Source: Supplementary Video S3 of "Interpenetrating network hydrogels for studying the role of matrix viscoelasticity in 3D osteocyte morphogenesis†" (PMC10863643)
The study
The authors embed mouse osteocyte-like IDG-SW3 cells, first differentiated in 2D for 14 days, in soft alginate–collagen hydrogels of similar stiffness but different stress relaxation speed, and examine cell shape, differentiation and function.

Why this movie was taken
It is a proof-of-concept test of live calcium imaging in 3D. The cells had been in the slow-relaxing gel for 7 days, in an idenTx 3 chip, and were loaded with the calcium dye Fluo-4 (brighter when calcium rises). They also carry Dmp1-GFP, a reporter of the early osteocyte stage; its emission overlaps with Fluo-4, so one signal shows both and steady brightness may be GFP. A baseline is followed by fluid flow through the gel; the matching supplementary figure gives 100 µl/min and a 100 µm scale bar. The frame interval and flow start time for this 3D movie are not stated in the text available. The file opens with title and text cards, which are not data. A companion movie uses a TRPV4 agonist instead of flow.

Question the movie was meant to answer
Does the calcium signal of cells embedded in the gel change when fluid flow is applied, and if so in which cells, when and for how long?

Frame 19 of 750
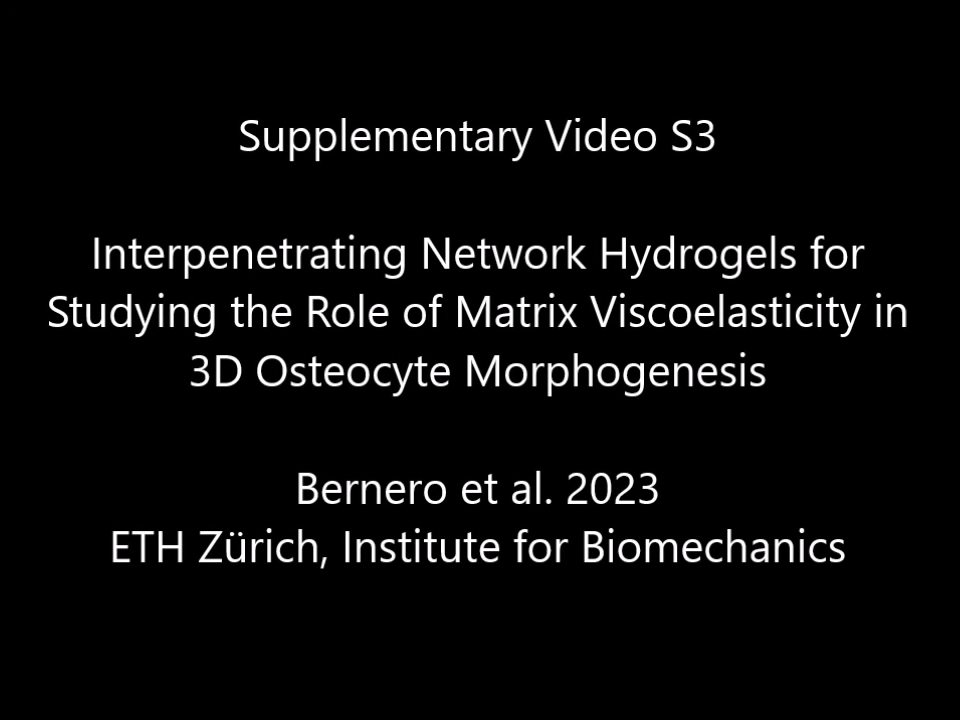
The system is a population of mouse IDG-SW3 cells, a bone-forming line on its way to becoming osteocytes, held inside a soft alginate–collagen gel whose stresses relax slowly. In bone, osteocytes sit in fluid-filled lacunae joined by canaliculi, and loading drives fluid past their bodies and dendrites. Work in other osteocyte preparations shows that this shear and drag can open mechanosensitive channels such as Piezo1 and TRPV4 and trigger ATP release. Calcium then enters from outside or leaves the endoplasmic reticulum through IP3 receptors, and pumps restore the low resting level, so a response usually appears as a transient spike or a series of them.

Here Fluo-4 should brighten within seconds as cytosolic calcium rises, whereas Dmp1-GFP reports early osteocyte identity and changes over hours or days. Because the two share one signal, a brief rise and fall in a cell would point to calcium, while steady brightness could be either. The experiment asks whether perfusion reaches embedded cells strongly enough to set off such transients; the gel probably shields them from much of the flow.

The cells' present state is unknown: this frame is a title card, showing neither cells nor baseline activity.

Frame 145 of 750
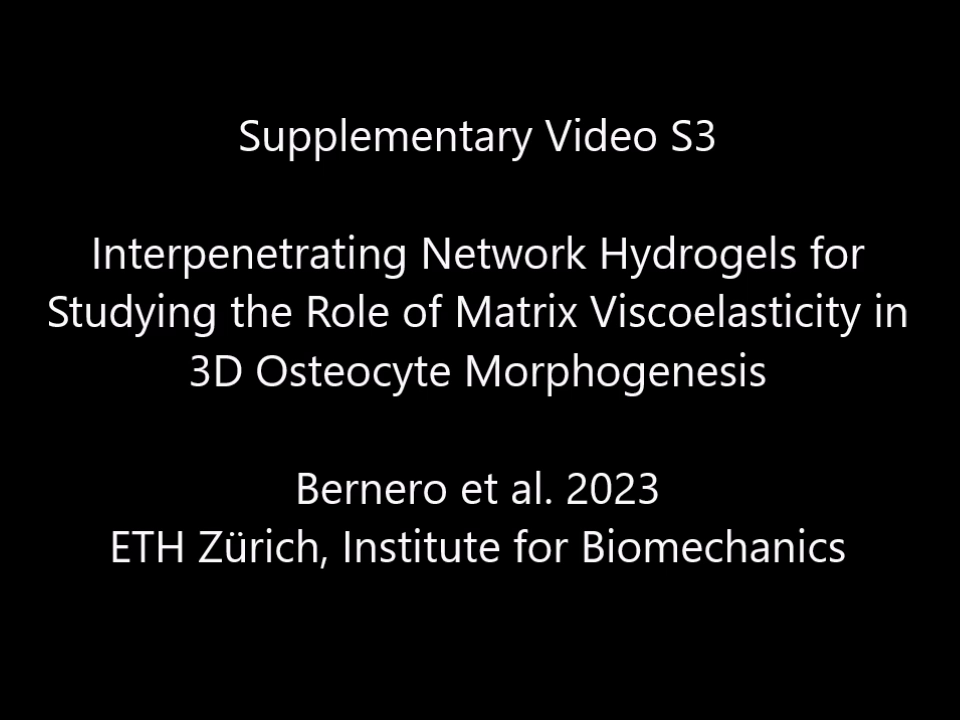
The cells are still out of view: the title card is unchanged, so this interval says nothing about their resting calcium, their shape or whether flow has begun. It should not be counted as part of a quiet baseline, because no cell has yet been recorded.

When the cells do appear, the baseline will matter as much as the flow period. Osteocyte-lineage cells in other preparations can show spontaneous calcium spikes without any mechanical stimulus, so a spike during perfusion would point to flow only if it is more frequent, larger or better timed to flow onset than the cell's own resting activity. Cells that stay evenly bright throughout would probably owe much of that signal to Dmp1-GFP, although sustained high calcium in a stressed cell could look the same.

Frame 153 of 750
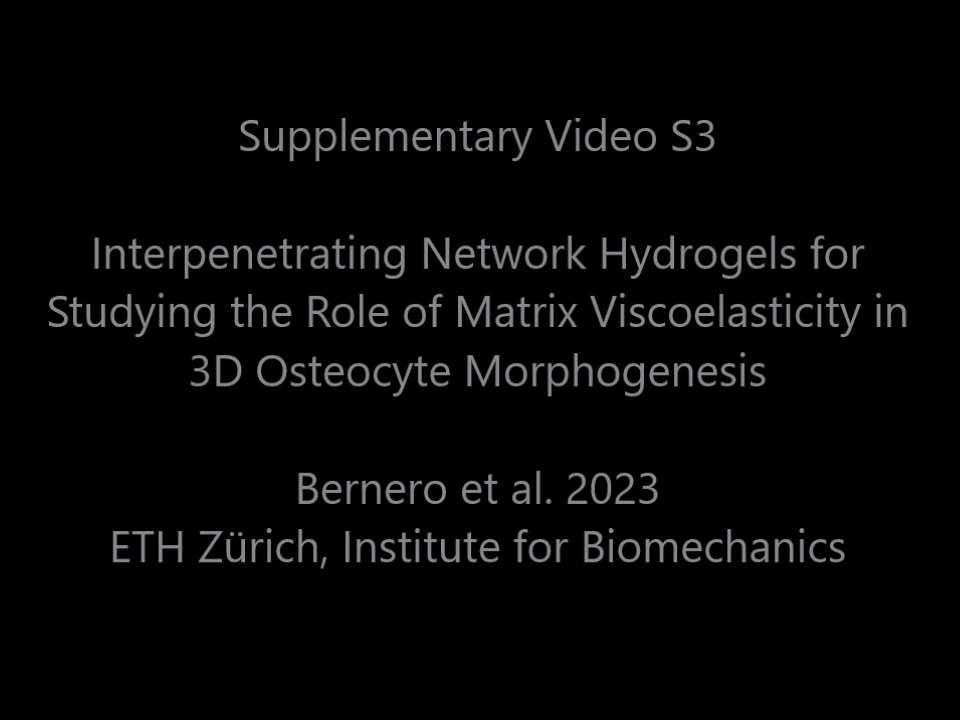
The cells have still not been shown, so this interval adds nothing about their calcium or their response to flow. Only the title text is dimming, evenly and as an edited fade; it carries no Fluo-4 or Dmp1-GFP signal and should not be read as falling calcium or bleaching dye.

One point matters for whatever cells come into view next. If the recording itself is faded in, all the cells would seem to brighten together, which could pass for a synchronised calcium rise. A real response in embedded cells would more probably be uneven: each cell should differ in its local drag, its channel and receptor levels and how full its calcium stores are, so some would spike early, some late and some not at all. Resting brightness is therefore best judged only once the background and the steadiest cells have stopped changing.

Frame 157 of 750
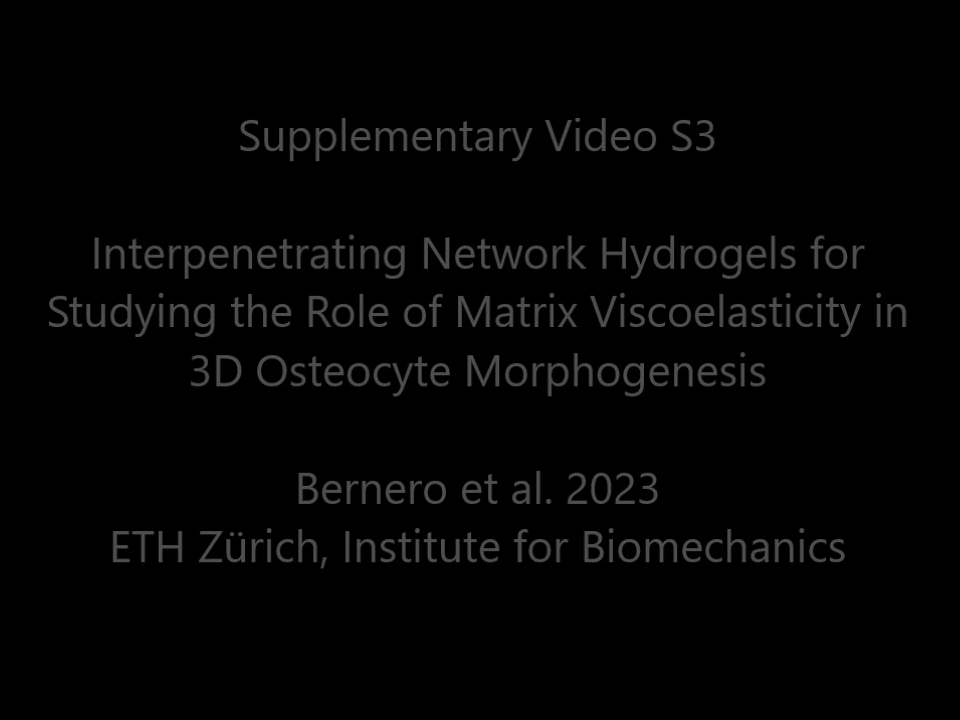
The cells remain out of view, so their calcium and their response to flow are still unknown. The title text is simply fading further, and no Fluo-4 or Dmp1-GFP signal has appeared behind it.

Once cells are visible, their shape will help in reading any calcium signal. After seven days in a slow-relaxing gel, cells may be hemmed in by a matrix that yields little on the timescale over which they push and pull, so they could probably stay rounder with fewer or shorter processes. Work on other osteocytes suggests that the processes, tethered to the surrounding matrix, sense flow more sensitively than the cell body. Sparsely branched cells might therefore respond weakly or rarely, and a silent cell would not by itself show that fluid failed to reach it.

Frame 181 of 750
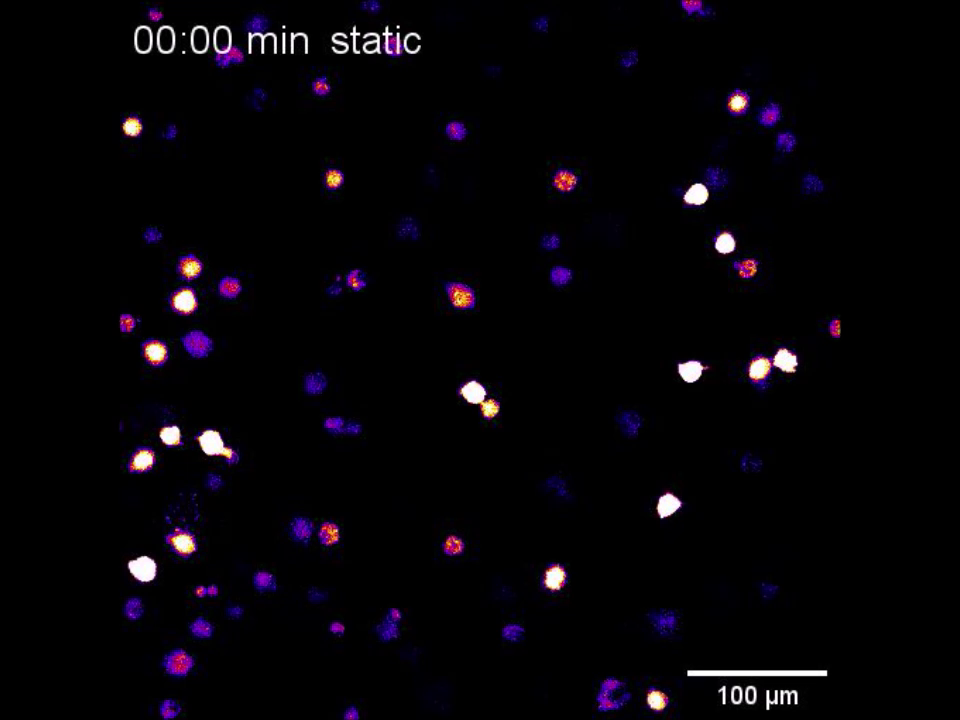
The cells are now in view and at rest without flow: the clock reads 00:00, static, so this is the start of the baseline. After seven days in the slow-relaxing gel most remain compact and rounded, roughly 12–20 µm across and scattered singly or in close pairs, with few visible processes. One bright cell sends a short, stubby extension toward a dim neighbour. This fits the earlier guess that the gel restricts spreading, although thin dendrites could be too dim to register or lie outside the focal plane.

The cells differ greatly in brightness even before flow. A minority are very bright, while many are faint, and neighbours often differ. Uneven Dmp1-GFP expression, dye loading, depth and resting calcium could each contribute; sustained calcium overload in damaged cells is another possibility. One time point cannot separate these. The brightest cells look saturated, so they could hide a further calcium rise, whereas dimmer cells have room to reveal one.

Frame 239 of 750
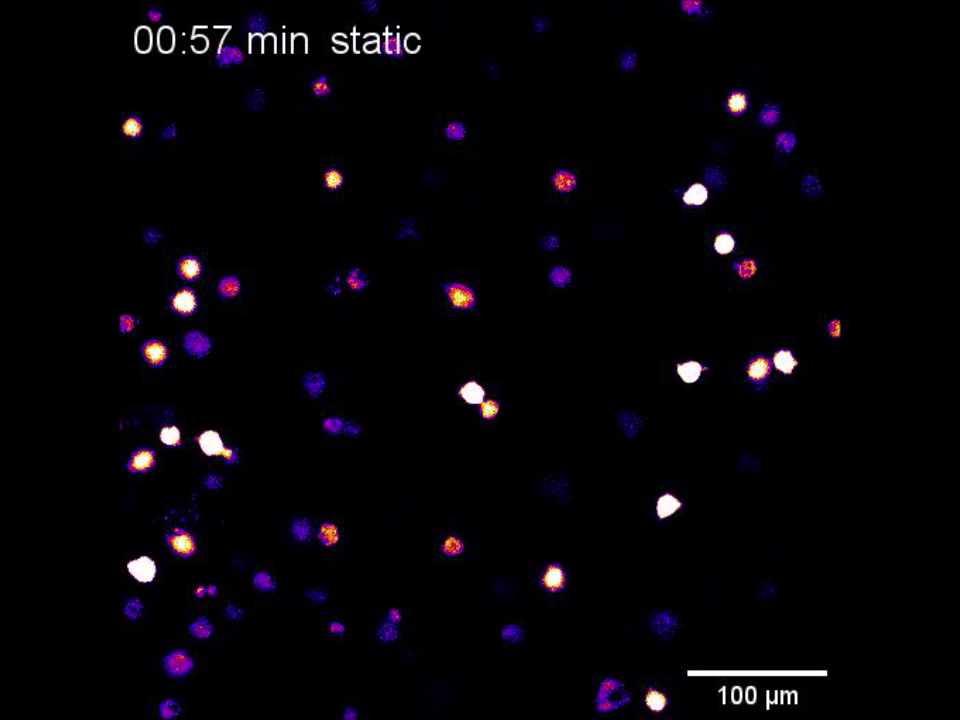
The cells stay at rest through almost a minute without flow. With an image every 3 seconds, none of about 90 cells shows a clear rise and fall, and no signal spreads from one cell to its neighbours. The faint and intermediate cells vary only by the flicker expected of a weak signal, so pumps in the plasma membrane and endoplasmic reticulum are probably holding their cytosolic calcium steady. Spontaneous spiking, raised earlier as a possible confounder, is not evident so far; a spike shorter than the sampling interval could still be missed, and rare spikes or slow oscillations would need a longer baseline.

The spread in brightness between cells also persists. It therefore looks like a lasting property of each cell, such as Dmp1-GFP level, dye load or depth, rather than cells caught at different points of a brief transient. A few bright cells just below saturation dim by roughly 5–10%, a slow slide that suits focus creep or bleaching better than calcium signalling. Sustained high calcium in the brightest cells is still possible, and their saturation would hide modest changes. The rounded shapes and the stubby extension do not visibly remodel.

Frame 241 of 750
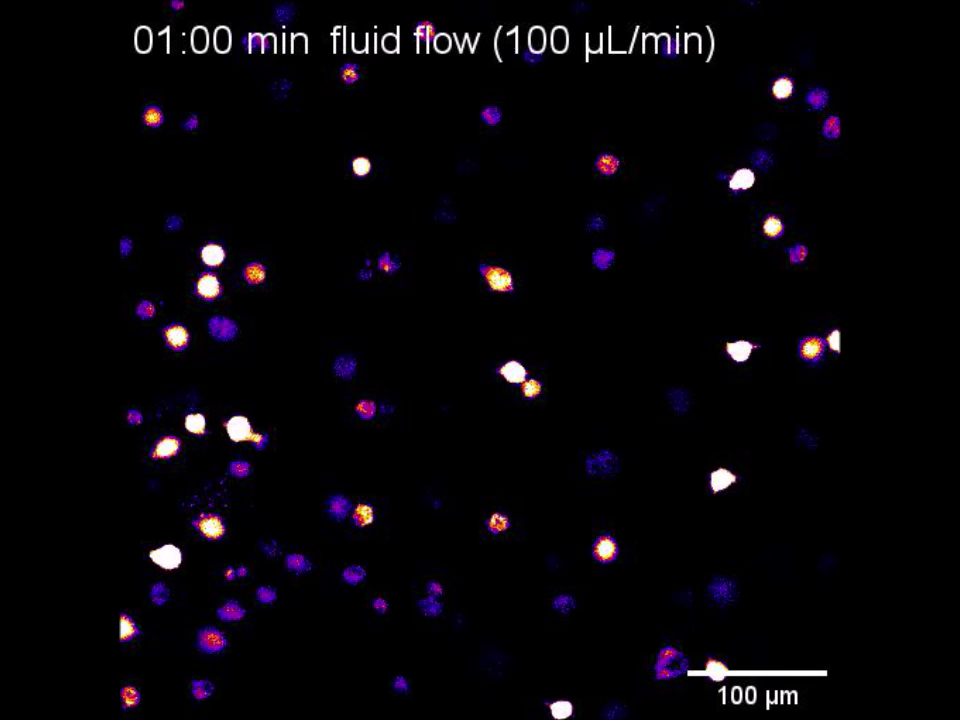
Flow loads these cells by deforming the gel they sit in. As the label changes to 100 µL/min, the whole population is carried the same way without rearranging, between two images that the clock puts three seconds apart; a pause between two joined recordings is also possible, so the true speed is uncertain. Displacement grows across the field from roughly 17 to 50 µm, while spacing lengthens by about 5% along the main direction and narrows by about 2% across it. A stage shift would move every cell equally, so the soft network is probably being dragged and stretched by fluid pressure. The cells may therefore feel matrix strain as well as shear.

No calcium response can be claimed yet. Of about 70 cells that can be matched across the jump, a dozen brighten by more than half, some to saturation, while a few dim by a third or more at the same moment, as expected if cells also shifted through the focal plane. A fast calcium rise in some brightening cells remains possible; a later rise and fall after the gel settles would be more convincing.

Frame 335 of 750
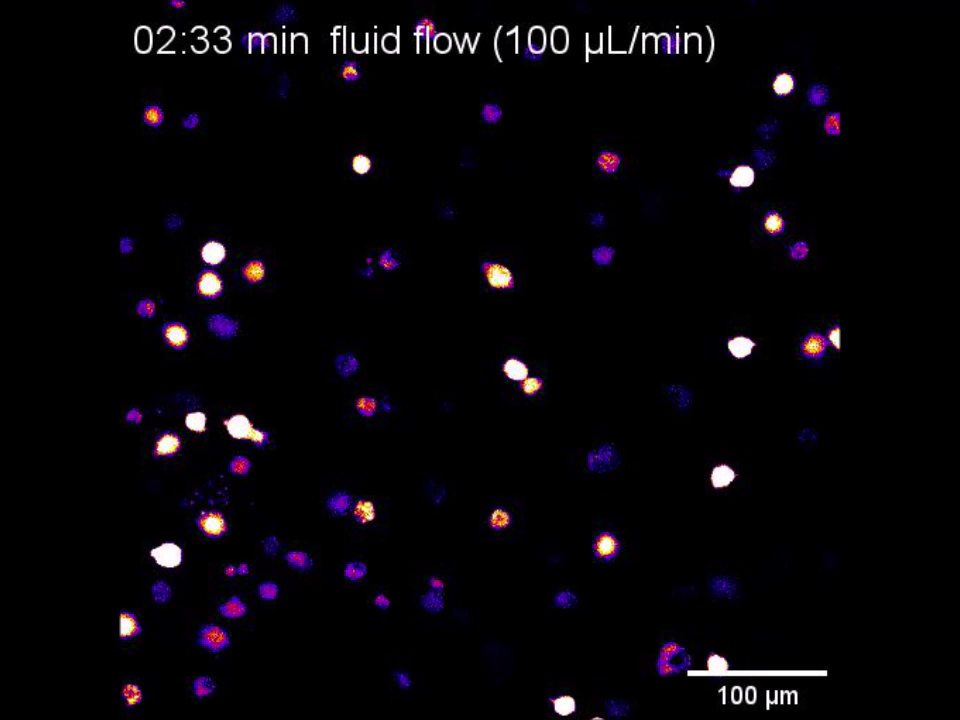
A few cells now fire brief, repeated calcium spikes, starting about 15 seconds after the flow label appears. Five of roughly 90 cells respond, all faint or moderately bright. One faint cell near the middle of the field roughly doubles its signal at 01:15–01:18, 01:27 and 01:39, falling back to rest between peaks. A second, well separated from it, peaks at 01:15, 01:21 and 01:30. Two very faint cells far apart each fire once, at 01:24–01:27 and 01:27. A fifth, in the crowded group of faint cells, peaks at 01:30 and again at 01:39, then decays over about 20 seconds. Most single peaks last only 3–6 seconds. Their neighbours stay steady, so focus drift is a poor explanation, and changes this fast point to Fluo-4, not Dmp1-GFP.

Probably mechanosensitive entry or store release raises cytosolic calcium and pumps clear it, with several cells cycling through this more than once. Load-induced calcium oscillations are known from other osteocytes (PMC5859015). No wave reaches neighbours, so each cell seems to respond alone. From about 02:00 to 02:33 no clear spike is seen. Most cells stay silent or are too saturated to judge, and with a one-minute baseline, chance spontaneous spikes are not fully excluded.

The gel has largely settled: cells creep only about 2 µm further, as expected if a viscoelastic, fluid-filled network is slowly yielding under sustained flow. The cells' rounded shapes persist.

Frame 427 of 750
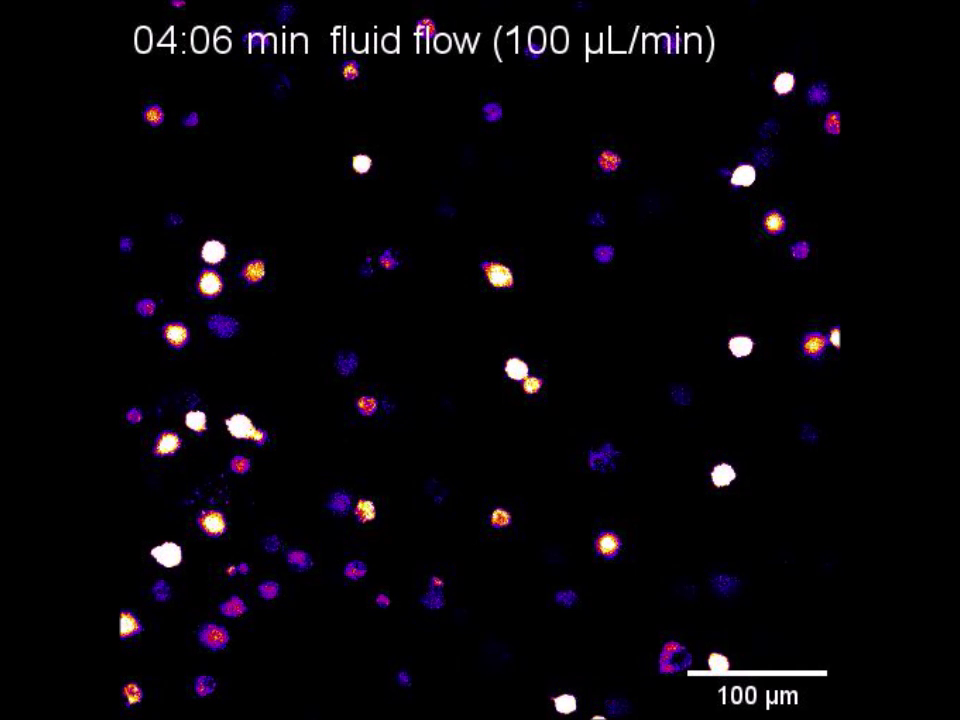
One cell keeps signalling under continuing flow while the rest of the population is quiet. The faint mid-field cell that fired three times soon after onset brightens again at 03:33, with smaller probable rises at 03:12–03:15 and 03:54–03:57, each lasting 3–6 seconds. The other four responders stay near rest, and no other unsaturated cell shows a clear rise and fall.

The response therefore seems to have two parts. Most responders fired only in the first minute of flow, when the gel had just been displaced, and may have sensed the change in load more than flow itself. The mid-field cell, with no spike in the baseline, reloads and fires at intervals of about 20 seconds, although its cell position now creeps by only about half a micrometre and strain is nearly steady. Sustained drag could be enough for it, or calcium entry, store release and refilling may have become a self-renewing cycle. Why the others stopped is open: adaptation of channels or receptors, or depleted stores, are guesses. A spontaneous rhythm in this one cell is still not excluded, because its baseline lasted only a minute.

Several cells keep a patchy, granular signal whose pattern persists, possibly Fluo-4 trapped in organelles or damaged cytoplasm, which would report cytosolic calcium poorly.

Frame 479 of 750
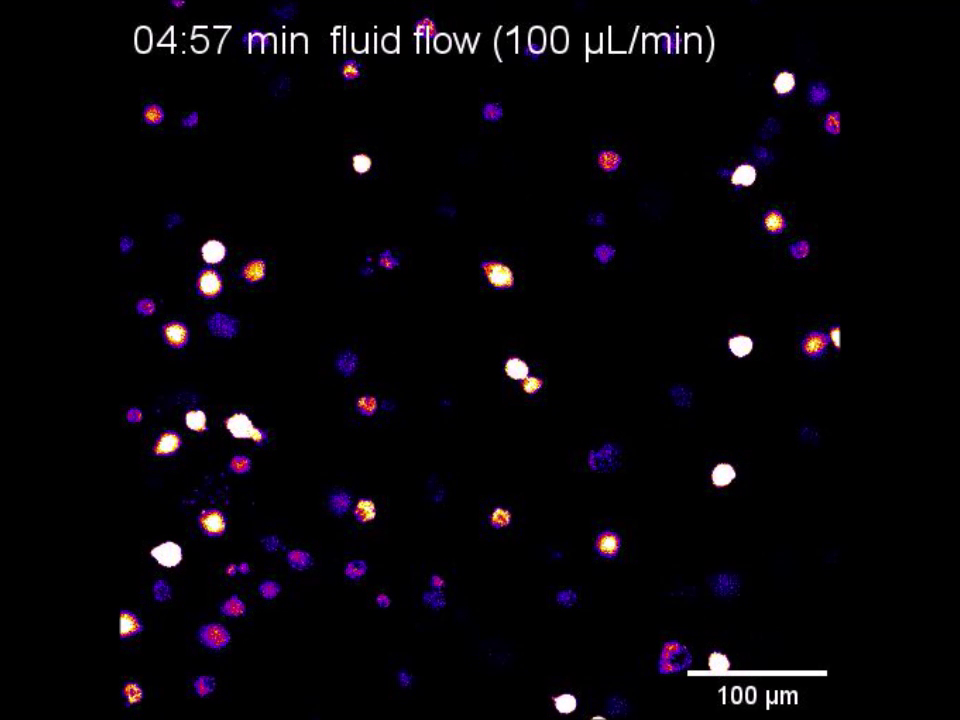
The same mid-field cell fires once more, at 04:45, nearly four minutes into flow. Its signal roughly doubles in a single image and is back at rest three seconds later, as strong as its first spikes, so its calcium stores and entry routes are not run down and its dye still reports well. No other unsaturated cell rises and falls beyond the flicker of its weak signal, and nothing spreads between neighbours. The gel holds the cells almost still, with shifts mostly well under 1 µm, so this spike comes without any new visible deformation.

Steady perfusion therefore can accompany continued spiking, but only in one of about 90 cells here. The other four responders have been quiet since roughly 02:00, so their activity clusters in the first minute of flow. Other work describes osteocyte calcium oscillations under load that do not fade, driven by outside calcium, ATP and stores (PMC5859015); the mid-field cell resembles that pattern, while the others look more like a response to onset. Whether the silent cells have adapted or sense only changes in load cannot be told without stopping and restarting flow. Total brightness falls only slightly, which argues against marked dye loss or bleaching as the cause of their silence.

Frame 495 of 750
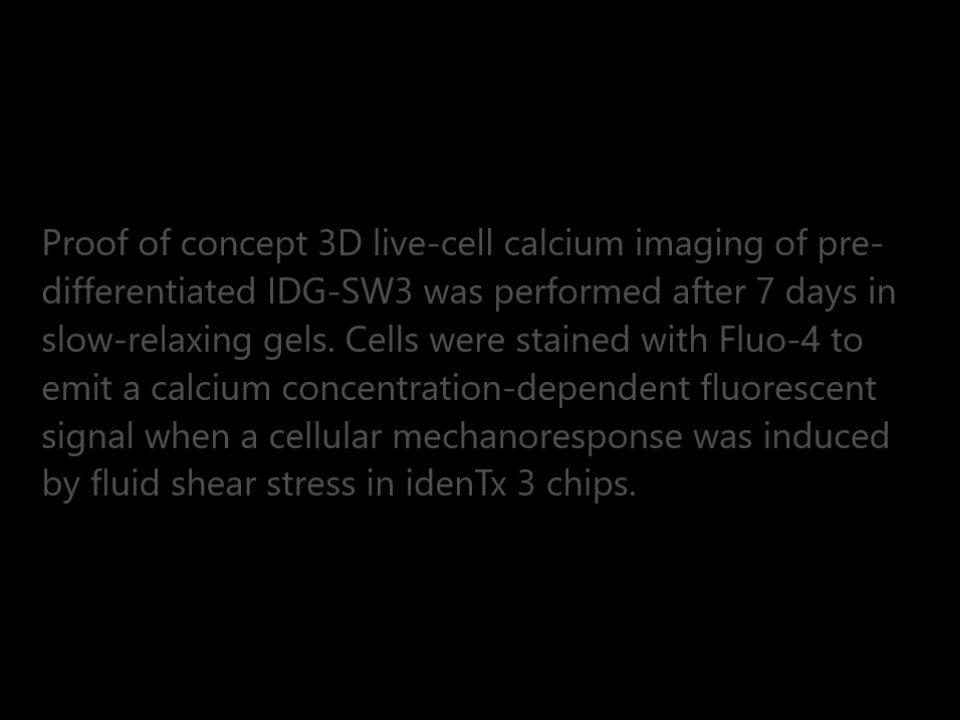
The cells have left view and an explanatory card has replaced them, so their calcium after about 04:57 is unknown. The vanished signal is an edit, not a fall in Fluo-4, and whether flow was later stopped or the cells recovered cannot be judged here.

The card attributes the mechanoresponse to fluid shear stress, but what the cells showed is narrower: brief spikes in five cells, four of them only in the first minute of flow and one repeating until 04:45. The gel was also displaced and stretched at onset, so matrix strain could have opened the same mechanosensitive channels, and shear on the embedded cells was not measured separately. Strain change is a weaker explanation for the repeating cell, whose late spikes came while the gel was almost still. Stepping the flow off and on would test whether the cells respond to onset, while blocking Piezo1 or TRPV4, or removing external calcium, would test how calcium enters.

